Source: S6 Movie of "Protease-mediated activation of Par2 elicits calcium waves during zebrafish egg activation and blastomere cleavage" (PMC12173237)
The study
The authors study how zebrafish eggs activate on release into water-like medium, which does not require sperm. They use protease inhibitors, CRISPR mutants of par2a (a cell-surface receptor switched on by extracellular serine proteases), calcium imaging and rescue injections.

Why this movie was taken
It compares calcium in an egg from a wild-type female (left, "WT") with one from a par2a homozygous mutant female (right, "par2a-/- mild"; "mild" is the authors' label for one of two classes of mutant mothers, sorted by the appearance of their clutches). Eggs carry maternally supplied GCaMP6s, a calcium sensor that is brighter when calcium rises, from Tg(actb2:GCaMP6s)lkc2. Fluorescence is pseudo-coloured with Fiji's "16 colors" table: blues are low, through green, yellow and red to white for the highest. Eggs were activated in E2 medium; the methods describe such eggs as unfertilized, unmounted and imaged on a low-power fluorescence microscope. The printed clock runs 0 to 695 s over 140 frames, about 5 s apart. Scale bar 200 µm (caption).

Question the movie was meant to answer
How do the level, spatial extent and time course of calcium compare between the wild-type and par2a mutant egg after activation?

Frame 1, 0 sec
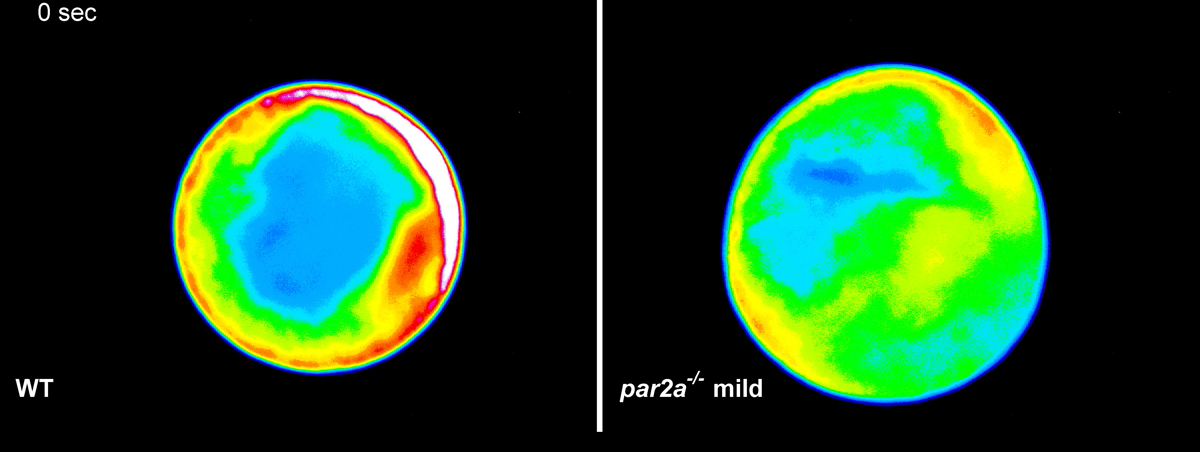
Each panel holds a single zebrafish egg, a large yolk-filled cell with a thin cortical layer of cytoplasm, cortical granules beneath its membrane and a chorion outside. From other work, contact with water-like medium triggers calcium release from internal stores without sperm (PMC12176225). A cortical calcium wave drives granule exocytosis, which helps lift the chorion, and a central one promotes the reorganisation of cytoplasm that builds the blastodisc (PMC8446563). Par2a could link extracellular serine proteases to this release, probably through G-protein signalling and IP3; the mutant egg tests whether the calcium response needs it.

The wild-type egg already has very strong GCaMP6s signal at clock zero, so activation has probably begun. A saturated crescent occupies one stretch of its cortex, the rest of the rim is moderately high, and the centre is low. The crescent may be a calcium wave under way or cytoplasm gathered at the animal pole; one frame cannot separate these. The par2a mutant egg has intermediate, patchy signal and a modestly raised rim, but no comparable crescent. Outside the crescent the two eggs are alike: their rims overlap in level, and the wild-type centre is actually about two colour levels below the mutant's. The mutant therefore lacks a strong focus of release, rather than being dimmer everywhere. Sensor amount, cytoplasm thickness and egg orientation also shape this widefield signal, so the time course must show whether the response itself is weaker.

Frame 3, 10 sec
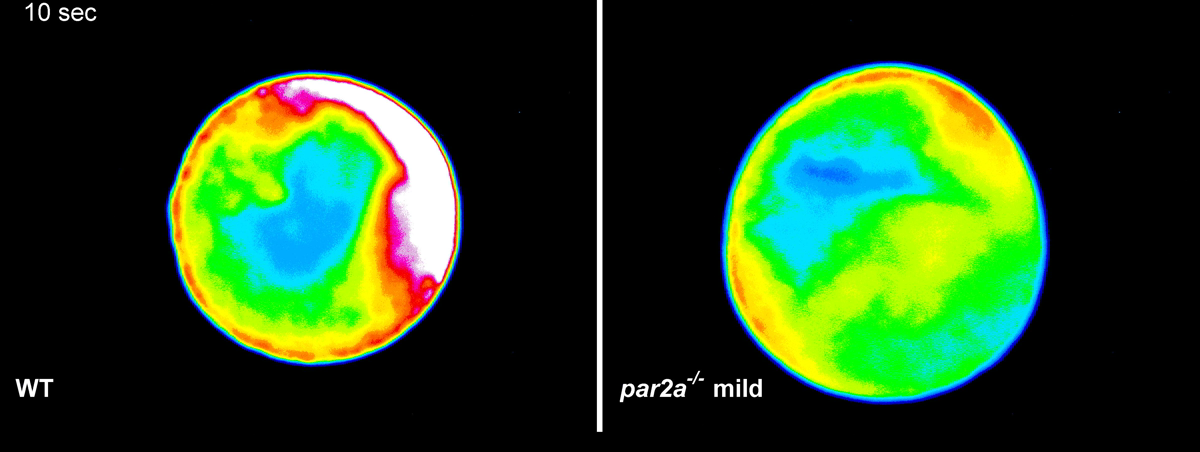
The wild-type egg is probably spreading its calcium release across the surface facing us. The saturated crescent advances steadily toward the egg's centre over both 5 s steps, swallowing the moderately raised patch beside it, while the low central area shrinks. If the egg is about 0.7 mm wide, the front moves at roughly 10 µm/s, similar to activation waves in other fish eggs, in which calcium released from one stretch of store triggers the next. That is too fast for cytoplasm simply gathering at the animal pole, which takes minutes. However, the crescent's ends barely advance along the rim, unlike a freely spreading wave, so the egg may instead be rolling and bringing an already bright cap into view.

The par2a mutant egg stays almost unchanged, with only a slight rise in the rim and central patches and no spreading front. Its start relative to activation is unknown, so a delayed response remains possible.

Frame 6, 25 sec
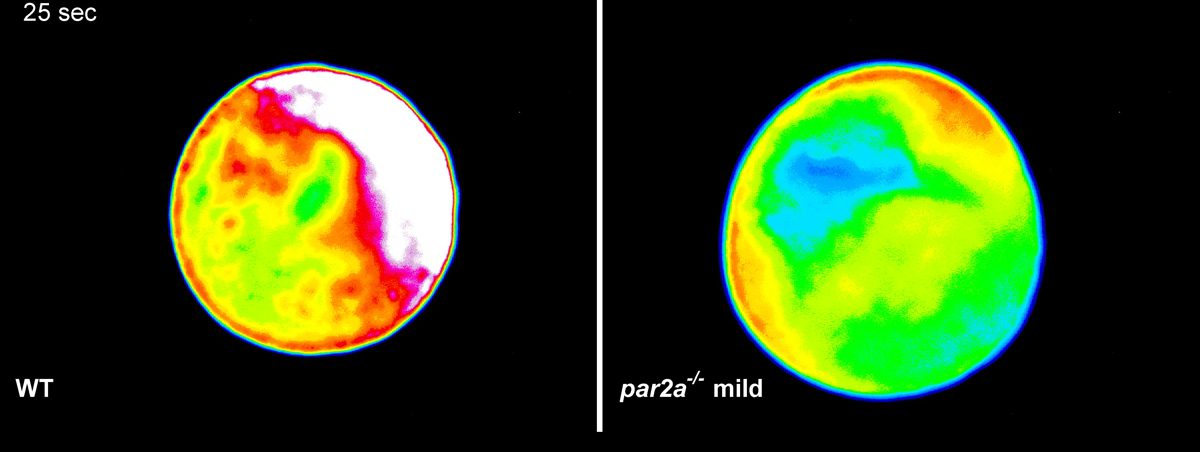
The wild-type egg is now raising calcium across the whole visible face, not only behind the advancing front. By 25 s the low central area has nearly filled in, leaving one small remnant, and patches and small spots well ahead of the front have brightened. Several of these brighten roughly in place, which makes the rolling egg suggested earlier less likely. The saturated cap widens inward at perhaps 5 µm/s, slower than my earlier estimate, while its ends still move little along the rim. The cap may therefore be a region of stronger or earlier release, with weaker release recruited elsewhere. Local spots probably reflect uneven calcium stores or cytoplasm among the yolk, although out-of-focus light from a wave on the far side could contribute to the general rise.

The par2a mutant egg is also gaining calcium, but weakly and slowly. Its brightest stretches of rim strengthen at every step and its intermediate central zone widens, so that about half the visible face is now at or above that level, against a third at clock zero. The rise amounts to about half a colour level on average, without a front or new foci. The eggs therefore differ in the size and spread of the response: the mutant does respond, but its release does not become regenerative.

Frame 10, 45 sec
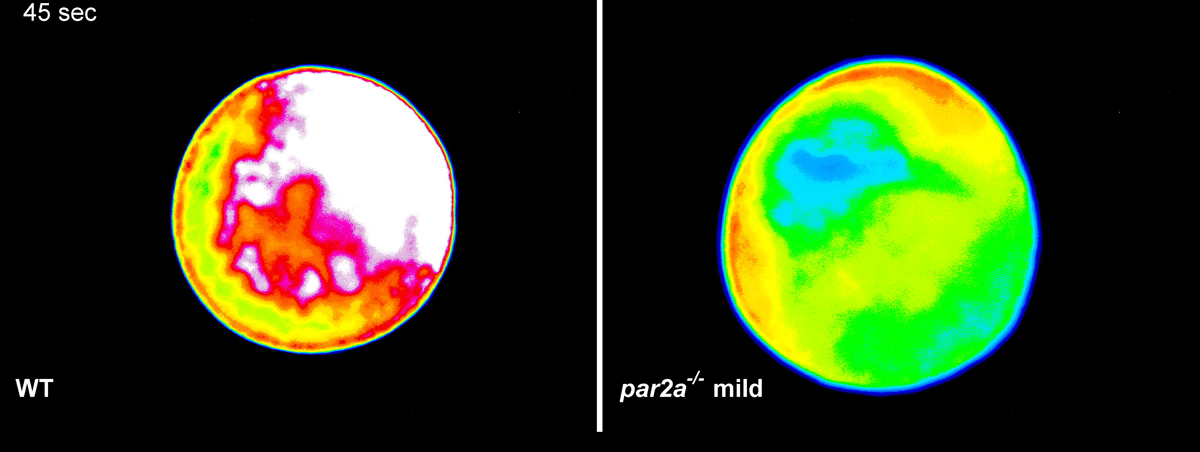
The wild-type egg is now drawing cytoplasm far from the cap into strong calcium release. Foci across the face reach the top of the scale by 45 s, forming a broken arc that curves round to meet the cap and encloses a less active island, itself rising. Growth is uneven: the cap's inner edge advances several micrometres per second in places but hardly at all near one end, and its ends stay nearly fixed at the rim. Separate foci brightening in place suggest local, regenerative release, probably from unevenly distributed stores, rather than one smooth front. The outer band beyond the arc barely rises, so a wave sweeping in from that margin is unlikely; that cortex may be less excitable, or the response may lie partly in deeper cytoplasm among the yolk. Because the cap is saturated, its peak cannot be read. The egg's outline also begins to shrink, by about 1–2%, while its signal is still climbing, so this may be the start of a calcium-driven cortical contraction.

The par2a mutant egg reaches the top of its weak rise at about 40 s and then levels off, with only its rim beginning to slip by 45 s. Its dimmest region has contracted a little, but it recruits no foci or front, so its release stops growing while the wild-type release is still spreading.

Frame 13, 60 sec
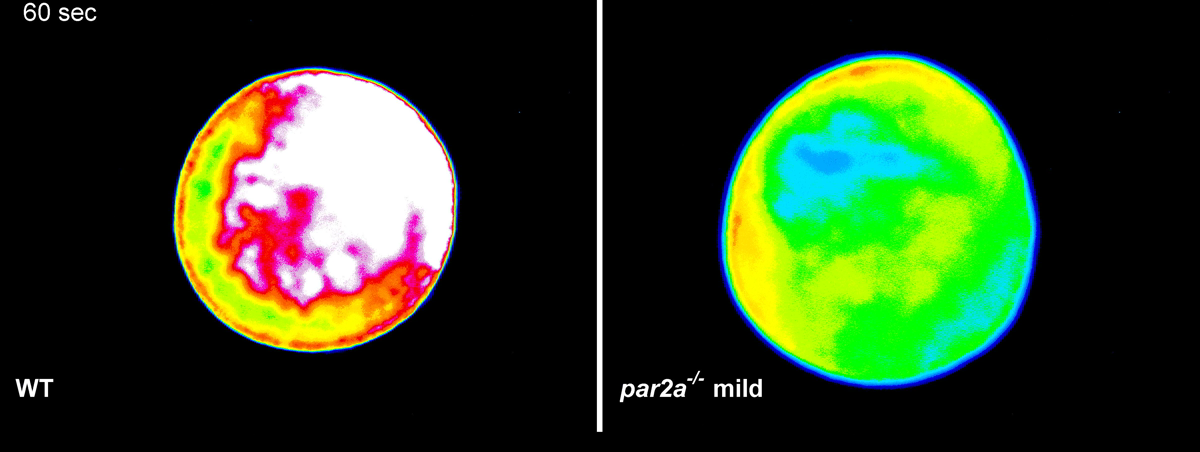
The wild-type egg is still recruiting calcium release, now mainly by filling the gap between its cap and the separate foci. The less active island narrows steadily, and the foci on its cap side merge with the cap, as expected if neighbouring stores excite one another. Both ends of the cap dim slightly near the rim, and the outer band stays moderate or falls a little. Activity is therefore concentrating inward, perhaps because calcium is being pumped back at the edges, although early cytoplasmic movement could contribute. The egg's outline shrinks by a further 1%.

The par2a mutant egg now shows a real, gradual decline. Its central intermediate zone breaks into shrinking patches and the brightest stretches of rim fade over successive steps, with no front. Having risen until about 40 s, its signal is now the falling side of a small, local calcium transient, probably cleared by pumps once weak release stops growing. Bleaching would not raise the signal first, but the egg's slight shift could contribute. A delayed response looks less likely, but is not excluded.

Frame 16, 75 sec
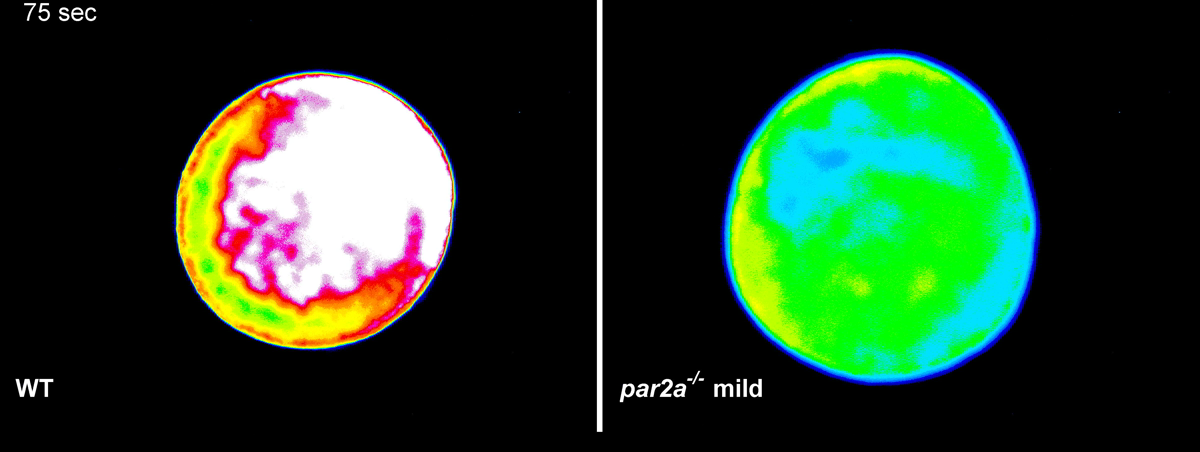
The par2a mutant egg is losing calcium signal across its whole visible face, while the wild-type egg holds a near-maximal response. In the mutant, the rim falls by about one colour level and the centre by about half as much: the brightest rim fades at each 5 s step, the central patches shrink to two small remnants, and the dimmest areas spread. Cortical calcium is therefore probably clearing fastest, with deeper or thicker cytoplasm holding its signal longer. The pattern is largely preserved, so pumps are probably outpacing weak release in place, rather than a wave retreating. Bleaching alone fits poorly, because this egg brightened for its first 40 s under the same light; a focus drift remains possible.

The wild-type egg is still recruiting the last of its less active island, which is now reduced to thin channels between saturated foci, but more slowly than before. Its outer band stays moderate, and the cap's upper end fades slightly further. Release and removal are probably approaching balance, although saturation would hide any change inside the cap. The egg's outline shrinks by about 2% in these 15 s, faster than before, and does so without the egg dimming, so cortical contraction or rounding up is more likely than a fading halo.

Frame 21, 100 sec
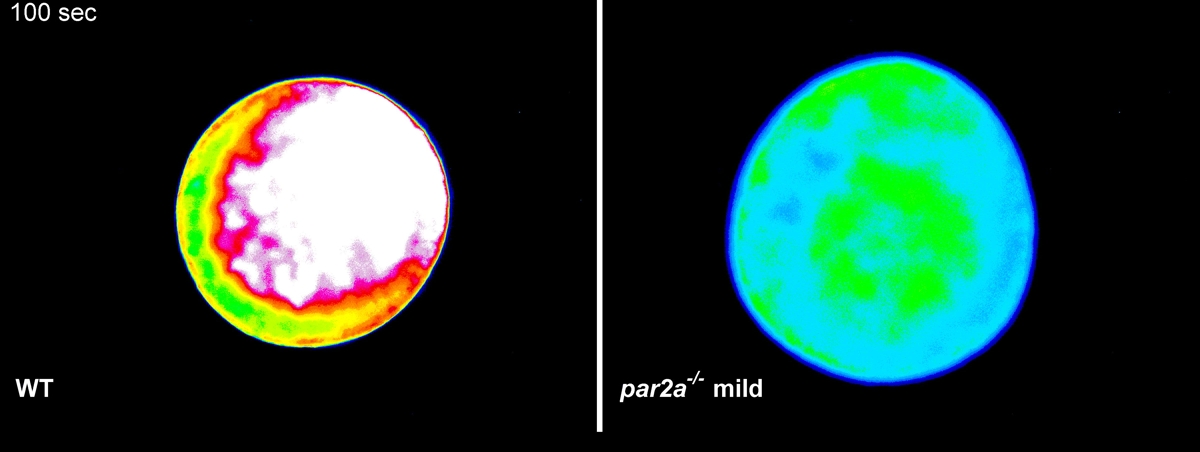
The wild-type egg is sustaining near-maximal calcium and has almost finished recruiting its less active island: the inner channels saturate by about 85 s, leaving only remnants beside the outer foci. Its saturated area is largest at 90–95 s, covering about half of the egg. The response is no longer spreading outward, because that ragged border holds, the outer band dims a little, and by 100 s both ends of the cap have slightly weakened along the rim. Release probably persists centrally while pumps gain at the margin, though cytoplasm starting to move inward could look similar. The egg's outline shrinks by another 2–3%, reaching its narrowest, about 7–8% below its starting width, just as the response peaks. That timing fits calcium-driven cortical contraction and loss of granule contents by exocytosis, although the egg may also be rounding up.

The par2a mutant egg keeps losing calcium signal, with no front or new foci. Its rim drops by one to two colour levels while a central patch hardly dims, reversing the earlier rim-high pattern and supporting faster clearance at the cortex. Its outline is also narrower, by about 4–5% since the start, but here the dimming rim could account for part of that.

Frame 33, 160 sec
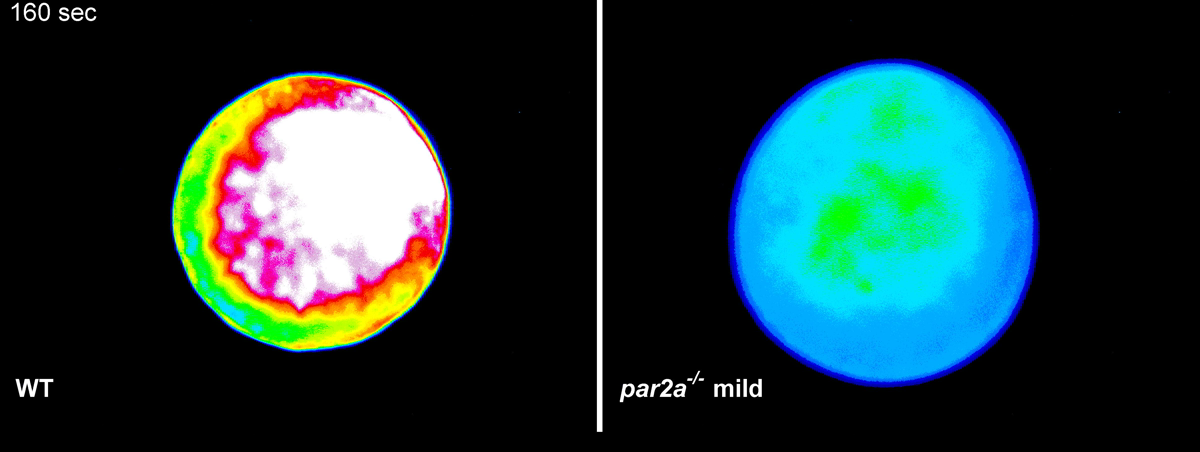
The wild-type egg has passed its peak and is beginning to clear calcium from the margin inward, though its core remains saturated. The upper end of the cap retreats steadily from the rim, the last-recruited foci drop just below saturation again, and the outer band falls by about one colour level in places. The ragged inner border barely moves, so this looks more like removal overtaking release in place than wholesale streaming of cytoplasm. The egg regains about 2% of its width, less than a third of what it lost while calcium was climbing, as expected if a cortical contraction begins to relax once the peak has passed.

The par2a mutant egg keeps losing signal, fastest around its margin, leaving a shrinking central patch that supports the earlier idea of cortical clearance. However, one dim spot brightens slightly while its surroundings fall, which clearance cannot explain; cytoplasm is probably redistributing slightly, or focus is drifting. There is still no front, so the eggs differ in strength and persistence, not simply timing.

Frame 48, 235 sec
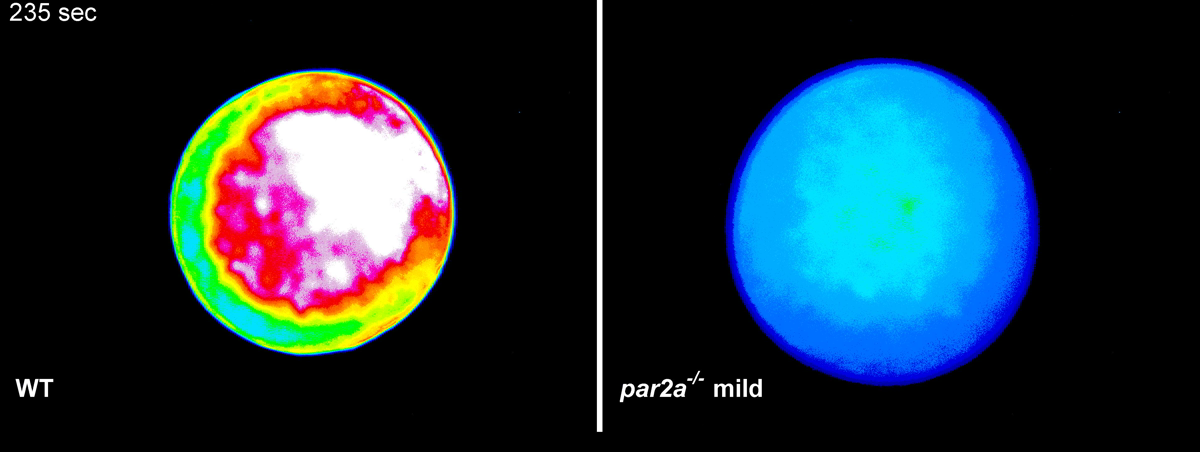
The wild-type egg is now clearing calcium mainly from the territory it recruited last, while the region around its original cap stays saturated. Former foci and the filled-in island steadily drop one to three colour levels, leaving a few bright spots in place, and both ends of the cap fade further. The ragged outer border hardly moves, so my "margin inward" description was too simple: pumps are probably overtaking weaker release throughout that area. An even decline from unequal peaks would look the same, because saturation could hide a fall in the core. The egg's outline also widens by about 2–3% despite the dimming, so a brighter halo is unlikely; slight flattening, rolling or swelling could explain it.

The par2a mutant egg falls by about another colour level, leaving one faint central focus. Its patchy signal becomes a smooth, centre-high dome, as expected if calcium is becoming more uniform and viewing depth increasingly shapes brightness. There is still no late wave.

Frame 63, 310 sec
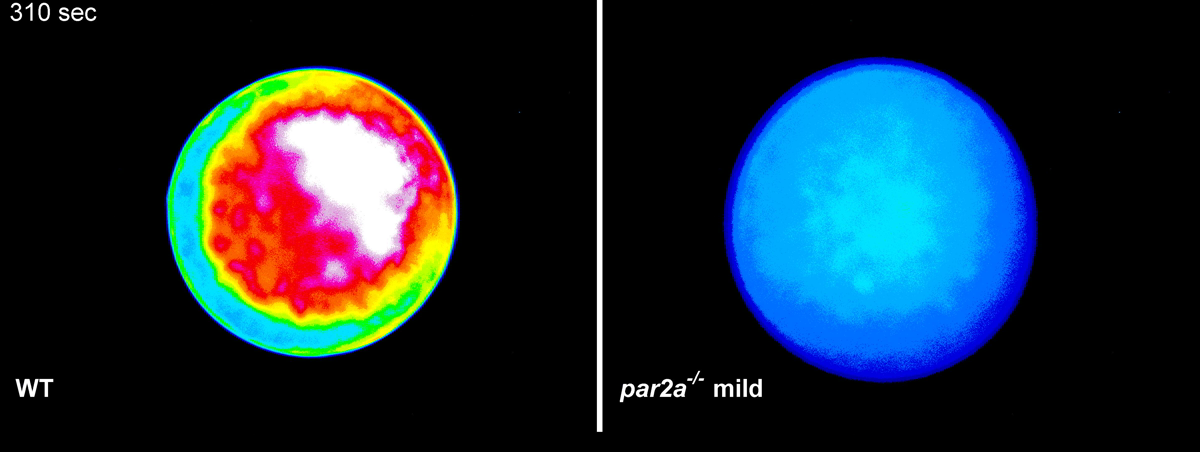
The wild-type egg is now clearing calcium even from its original cap, more than 300 s into the recording. The saturated core shrinks on both its inner and rim-facing sides and by 310 s has separated from the rim where the cap began. This corrects my view that the cap region was holding its level: saturation was probably hiding part of its decline. Former foci fall by about one or two more levels and the outer band also dims, yet the ragged border and a persistent bright spot stay nearly in place. Pumps outpacing release across unequal peaks explains this better than rolling or bulk streaming, although slow inward cytoplasmic movement could help concentrate the core. The outline widens by roughly another 2%, consistent with flattening or swelling.

The par2a mutant egg declines much more slowly, losing its last central focus and part of its central dome, with no wave. It is probably approaching resting calcium, while the wild-type core remains far higher.

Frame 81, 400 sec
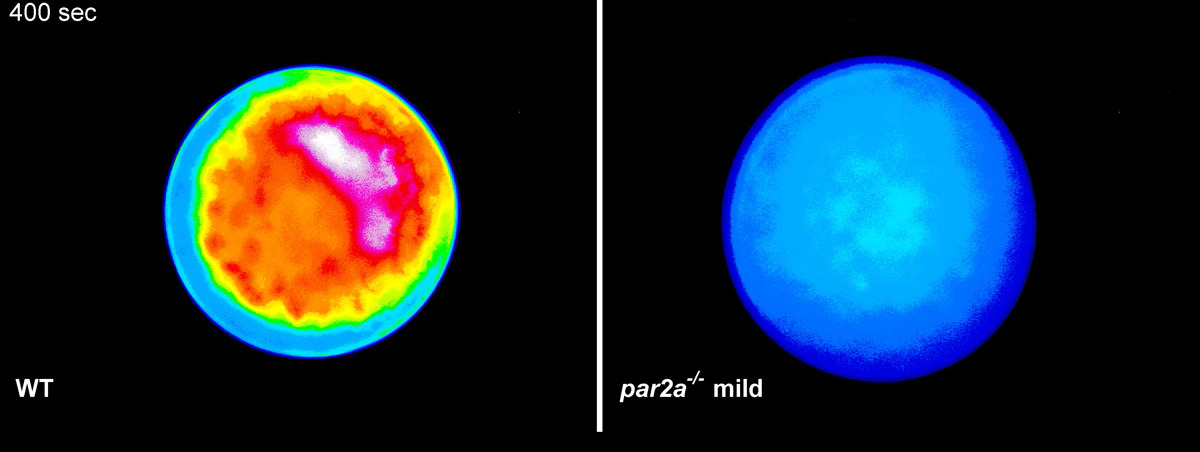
The wild-type egg is now clearing calcium from every part of its response, including the core. The saturated region shrinks steadily on both sides, and by 400 s it has reduced to one small patch plus a separate, just-subsaturated lobe. The area that was the less active island, recruited last, falls fastest. It is now a smooth, lower zone beside the core, and most of the former foci fade into their surroundings. This suggests that local release sites are shutting down while pumps, and perhaps diffusion, even out what remains.

The ragged border keeps its scalloped shape, but it and its foci creep outward by about 10 µm, more than the egg's radius grows, while the outer band drops to about the mutant's level. A structural limit such as the edge of thicker cytoplasm would carry its foci with it like this. The band is probably part of the egg, not a space under a lifting chorion: a thin brighter cortical line still runs along its outer edge, the band narrows rather than widens, and chorions of other unfertilized wild-type eggs in this study lift to about one and a half egg widths within minutes. The egg widens by another 1%, probably still recovering from its contraction.

The par2a mutant egg barely changes, apart from slight contraction of its central dome, so it is probably near baseline, still without a late wave.

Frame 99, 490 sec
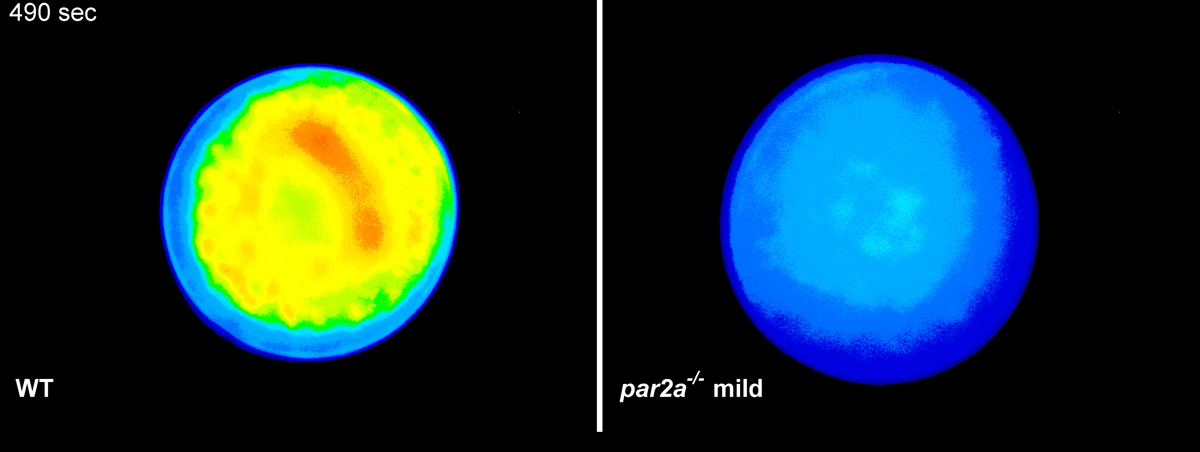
The wild-type egg is now clearing calcium across its whole response, with release apparently too weak to sustain any part of it. Saturation no longer masks the core, which falls steadily by about one colour level every 15 s, while the surrounding territory loses two to three levels. The core therefore drops the most in absolute terms, as expected when removal scales with calcium level, although GCaMP6s is not a linear reporter. What remains is a faint arc along the inner part of the original cap. The former island is again the lowest zone inside the ragged border, and most foci fade without moving inward, arguing against bulk streaming. The border keeps its scallops but creeps outward by roughly another 10 µm, again more than the egg's radius grows, so it behaves like a structure that the egg's slow shape change carries along.

The par2a mutant egg dims only slightly, mainly at its margin and central patches, without a late wave. Both outlines widen by about 1%, so late widening is not unique to wild type; this weakens any link between it and the strong calcium response.

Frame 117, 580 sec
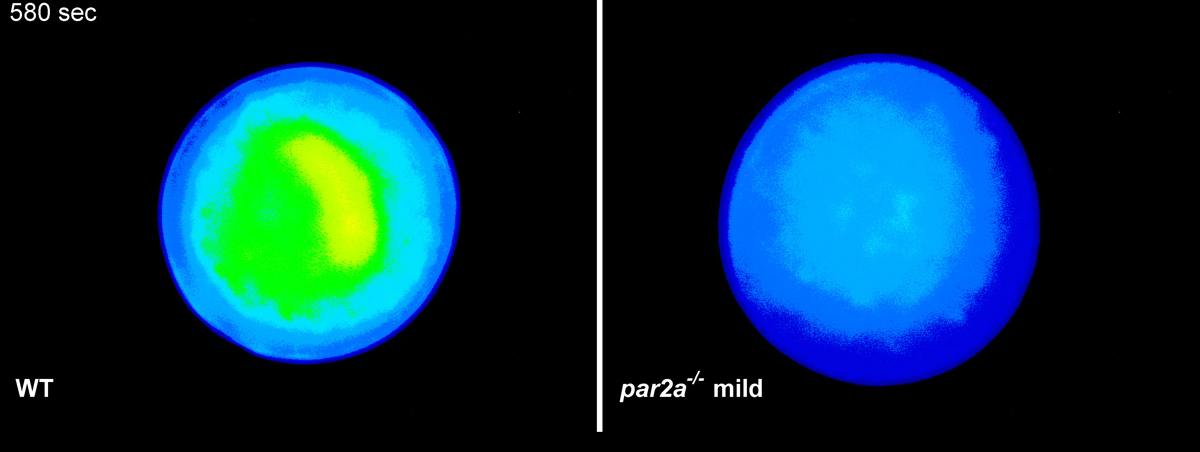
The wild-type egg is still clearing calcium, but its core is slowing: it falls about three colour levels in 90 s, roughly half the rate seen before 490 s. That is expected if removal depends on calcium level and release has nearly stopped. The former island loses only about one level while its surroundings lose two or more, so calcium across that area evens out. The territory between the cap and the rim drains fastest. Foci along the scalloped border are the last to fade, in place, and are gone by 580 s. An arc along the inner cap persists, its brightest point moving to the lower end; it could mark thicker cytoplasm or a lingering release zone. The outer band dims as the interior does, which fits shared clearance, with some light scattered from the interior.

The par2a mutant egg loses only a little central signal and is near a plateau, with no late wave. The wild-type interior remains clearly higher, although its margin now resembles the mutant's. Both outlines widen by less than 1%, again not specific to wild type.

